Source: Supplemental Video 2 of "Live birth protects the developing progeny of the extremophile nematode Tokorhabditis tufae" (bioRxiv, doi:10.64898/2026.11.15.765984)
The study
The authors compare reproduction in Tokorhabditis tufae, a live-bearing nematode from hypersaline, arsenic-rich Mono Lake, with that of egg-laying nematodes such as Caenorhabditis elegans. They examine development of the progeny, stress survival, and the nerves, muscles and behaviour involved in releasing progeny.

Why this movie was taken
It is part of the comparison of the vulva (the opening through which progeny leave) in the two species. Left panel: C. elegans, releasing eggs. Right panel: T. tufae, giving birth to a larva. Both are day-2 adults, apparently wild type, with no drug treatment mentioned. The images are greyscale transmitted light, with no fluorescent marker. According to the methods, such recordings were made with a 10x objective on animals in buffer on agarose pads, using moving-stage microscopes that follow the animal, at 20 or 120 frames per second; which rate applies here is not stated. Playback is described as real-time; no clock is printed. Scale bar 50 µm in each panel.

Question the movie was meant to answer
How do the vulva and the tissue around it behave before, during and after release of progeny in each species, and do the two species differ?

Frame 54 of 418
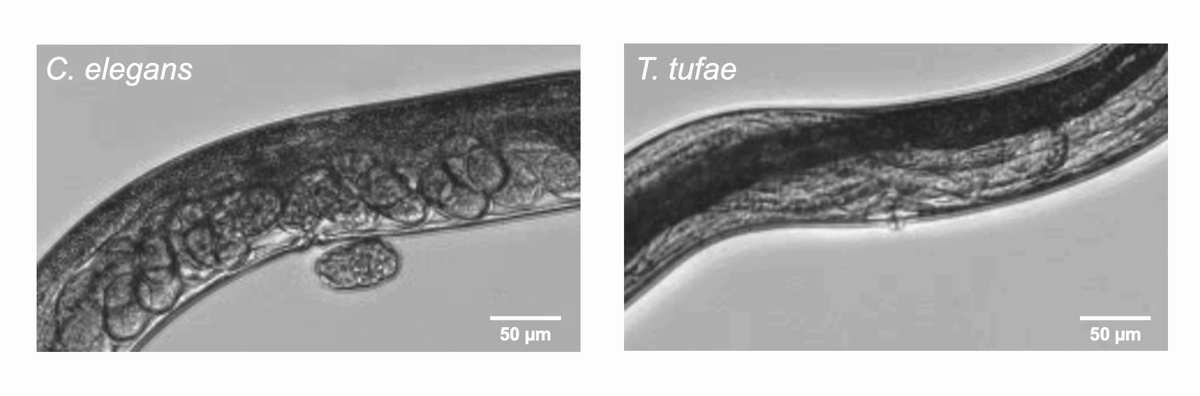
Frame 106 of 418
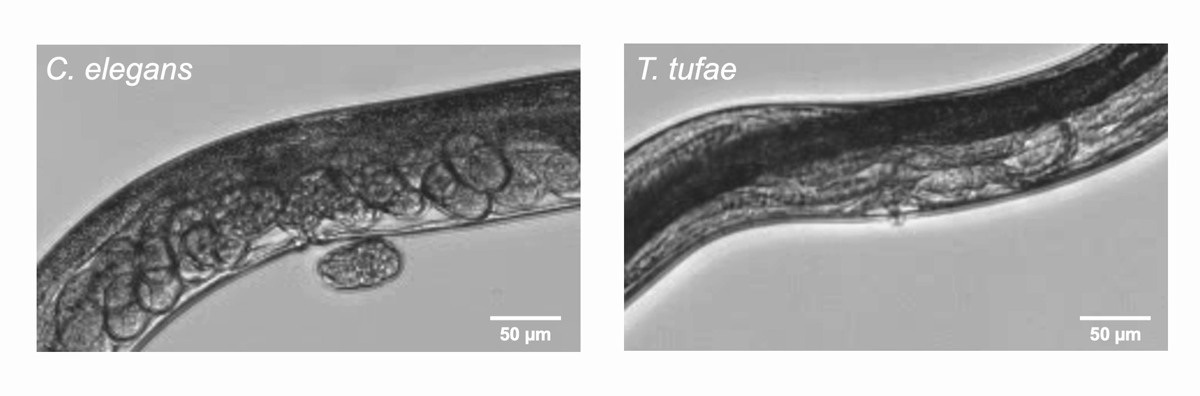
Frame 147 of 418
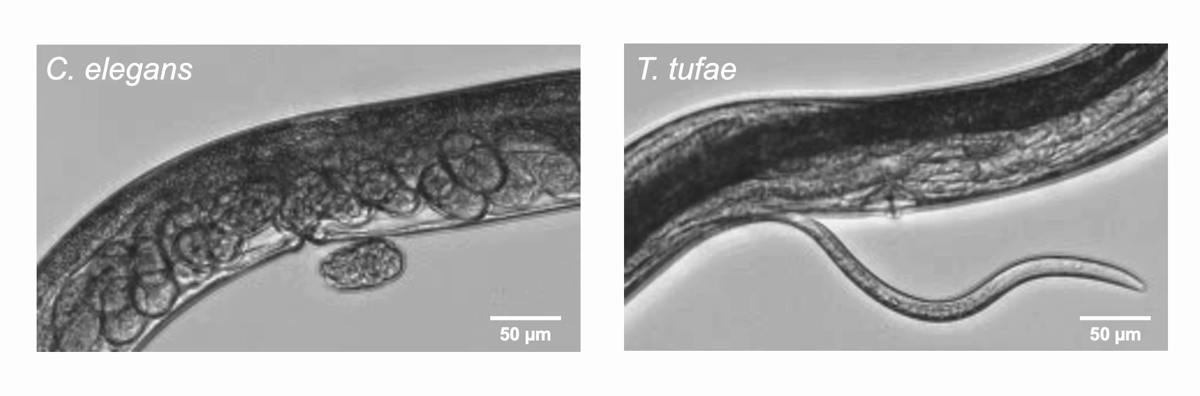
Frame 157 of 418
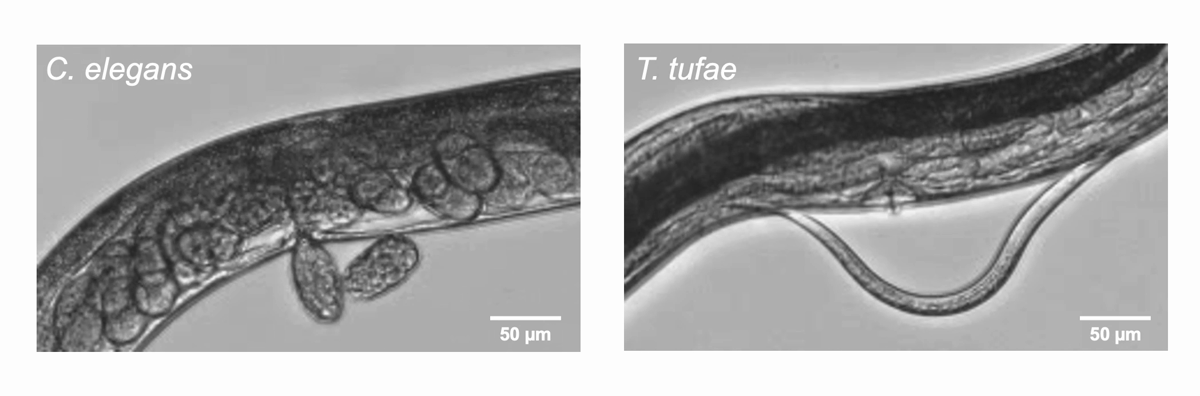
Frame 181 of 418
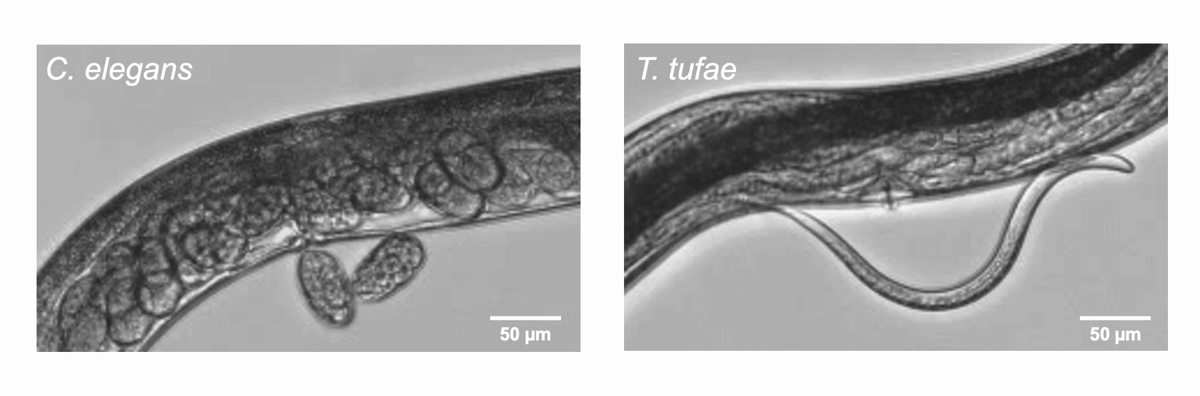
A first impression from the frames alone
Birth has a slow plug phase, then an exit much faster than the newborn crawls, suggesting ejection rather than self-propulsion alone. Seen: a dark tip fills the slit from about frame 118 and advances little through 131. By 143 the whole larva is outside; the notes place most of the exit in frames 134-138, at least 350 µm, or nearly 90 µm per frame. The sheets alone (inside at 131, out at 143) give roughly 30 µm per frame as a lower estimate. The same newborn later slides only tens of µm over about 80 frames (207-286). This ratio does not depend on the unknown frame rate. The C. elegans egg leaves within about one frame (156 to 157), a similar speed scale. Inference: the notes lean toward a larva pushing itself out, but that may describe only the slow plug phase. The fast phase could be stored uterine pressure, recoil of a folded larva, or an unseen maternal contraction released once the tip breaks the seal. This would also fit the slow exit from the SDS-killed mother in the companion recording.

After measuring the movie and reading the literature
Worm birth: brief plug, then accelerating fast exit
In four of four filmed wild-type births a T. tufae larva left its mother within about 0.2 s, faster than a filmed newborn swims, but the one larva filmed leaving a dead mother also sped up on its way out, only far more slowly, so the fast exit does not by itself prove that the mother ejects it.

No movie shows an immobilised larva, a punctured mother or a paralysed live mother, so what drives the fast exit is untested. What is seen is this. In the main movie a T. tufae larva plugs the vulva with its head from about frame 118, protrudes 15 um by frame 133, and then reads 69, 192 and 342 um emerged in three successive distinct images. Nearly half the file frames are repeats, so the first reader's per-frame speeds needed correction, but the event is not a splice. At an inferred 20 images per second the exit takes 0.15 s. Figure 1A prints 0.2 s for the matching stage of Video 1.

The clocked Video 3 gives the profile: 1.3-1.9 mm/s for the first 130 um, rising to about 8 mm/s as the rear half passes, then about 0.1 s with the tail tip held at the vulva. All four independent wild-type births end fast, and the three that I traced accelerate. One free newborn, tracked in Video 5, swam at a median of 0.16 and at most 0.48 mm/s, so exit outpaces swimming in the one larva tested. Two measurements weaken that contrast: newborns bend as quickly as they exit, and in Video 3 the head advanced at about 3.4 mm/s as its tail tip came free.

Does the mother eject the larva? Partly supported. In favour, exit exceeds free swimming, an uncoordinated larva of a live mother still has a fast phase (by eye), and the exit from an SDS-killed mother took about 4.4 s on an inferred clock, 22-38 times longer than from live mothers. Against, that same dead-mother exit also accelerated, from about 1.4 to 8 um per file frame, and also beat the larva's later crawling. Acceleration and a high exit-to-crawl ratio therefore do not need a living mother, in the single case filmed. I saw no sharp maternal narrowing. SDS may have harmed that larva. Larval activity with maternal or elastic assistance fits best; this is inference.

The preprint already shows a fast birth, an opening of under 0.1 s, larval movement before birth, rarer births of Unc larvae and births from dead mothers at about a third of the hourly rate, and concludes that mother and larva both contribute. Its Supplemental Figure 8 plots births per hour, not exit speed. Pressure-assisted egg release is already proposed in C. elegans (PMC11722301). What remains new is the time course of exit and its slower counterpart in one dead mother: modest, but easily tested by filming such births at 120 fps.

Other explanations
1. Maternal pressure/contraction as the main driver of the fast phase. For: 8 mm/s peak, free larva slower (1 larva), dead-mother exit slower (1), Unc larva still has a fast phase (1). Against: dead-mother exit accelerates; no sharp narrowing; stall with tail tip held in Video 3; progeny genotype affects birth rate (Fig. 6E). 0.2.
2. Larva alone (traction on walls, elastic straightening). For: SDS birth; S-posture before birth (Fig. 5B-C); 3.4 mm/s head advance in Video 3 as the tail comes free. Against: very slow SDS exit; free swimming well below exit speed. 0.15.
3. Vulval ring squeezing the tapering rear. For: speed peaks late; tail tip then held about 0.1 s. Against: acceleration with a dead mother. 0.04 as sole cause.
4. Cut or repeated frames. Repeats are real but shared by both panels, and the clocked Video 3 shows the same profile. 0.01.

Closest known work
Nearest: the source preprint 10.64898/2026.11.15.765984 (opened): same births, fast birth, joint mother-larva conclusion. Left as new: the length-time course (accelerating, late peak, tail-tip stall) and the much longer but accelerating exit from one dead mother.
PMC11722301 (opened, keyword passages): high-inside hydrostatic pressure proposed to aid C. elegans egg laying, ~140 kPa cited, egg expulsion timed; expulsion time not significantly changed by hyperosmotic conditions under direct vulval-muscle drive. Same: pressure as aid. Differs: immobile eggs, other species.
PMC8363662 (opened, keyword passages): obligate live birth and vaginal folding in T. tufae; no birth mechanics in the passages.
PMC10325857, PMC12714348: abstract openings only.

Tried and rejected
Splice/repeat artefact: repeats do not explain the jump. Automatic larva tracking in the main movie: contaminated by maternal drift, replaced by hand tracing. Maternal squeeze: none sharp; one site failed. Main-movie frames 207-286 as crawling reference: unfair, larva mostly resting against the mother; replaced by Video 5 swimming (a check was a failed run). Pixel change as a speed measure: does not separate bending from travel.

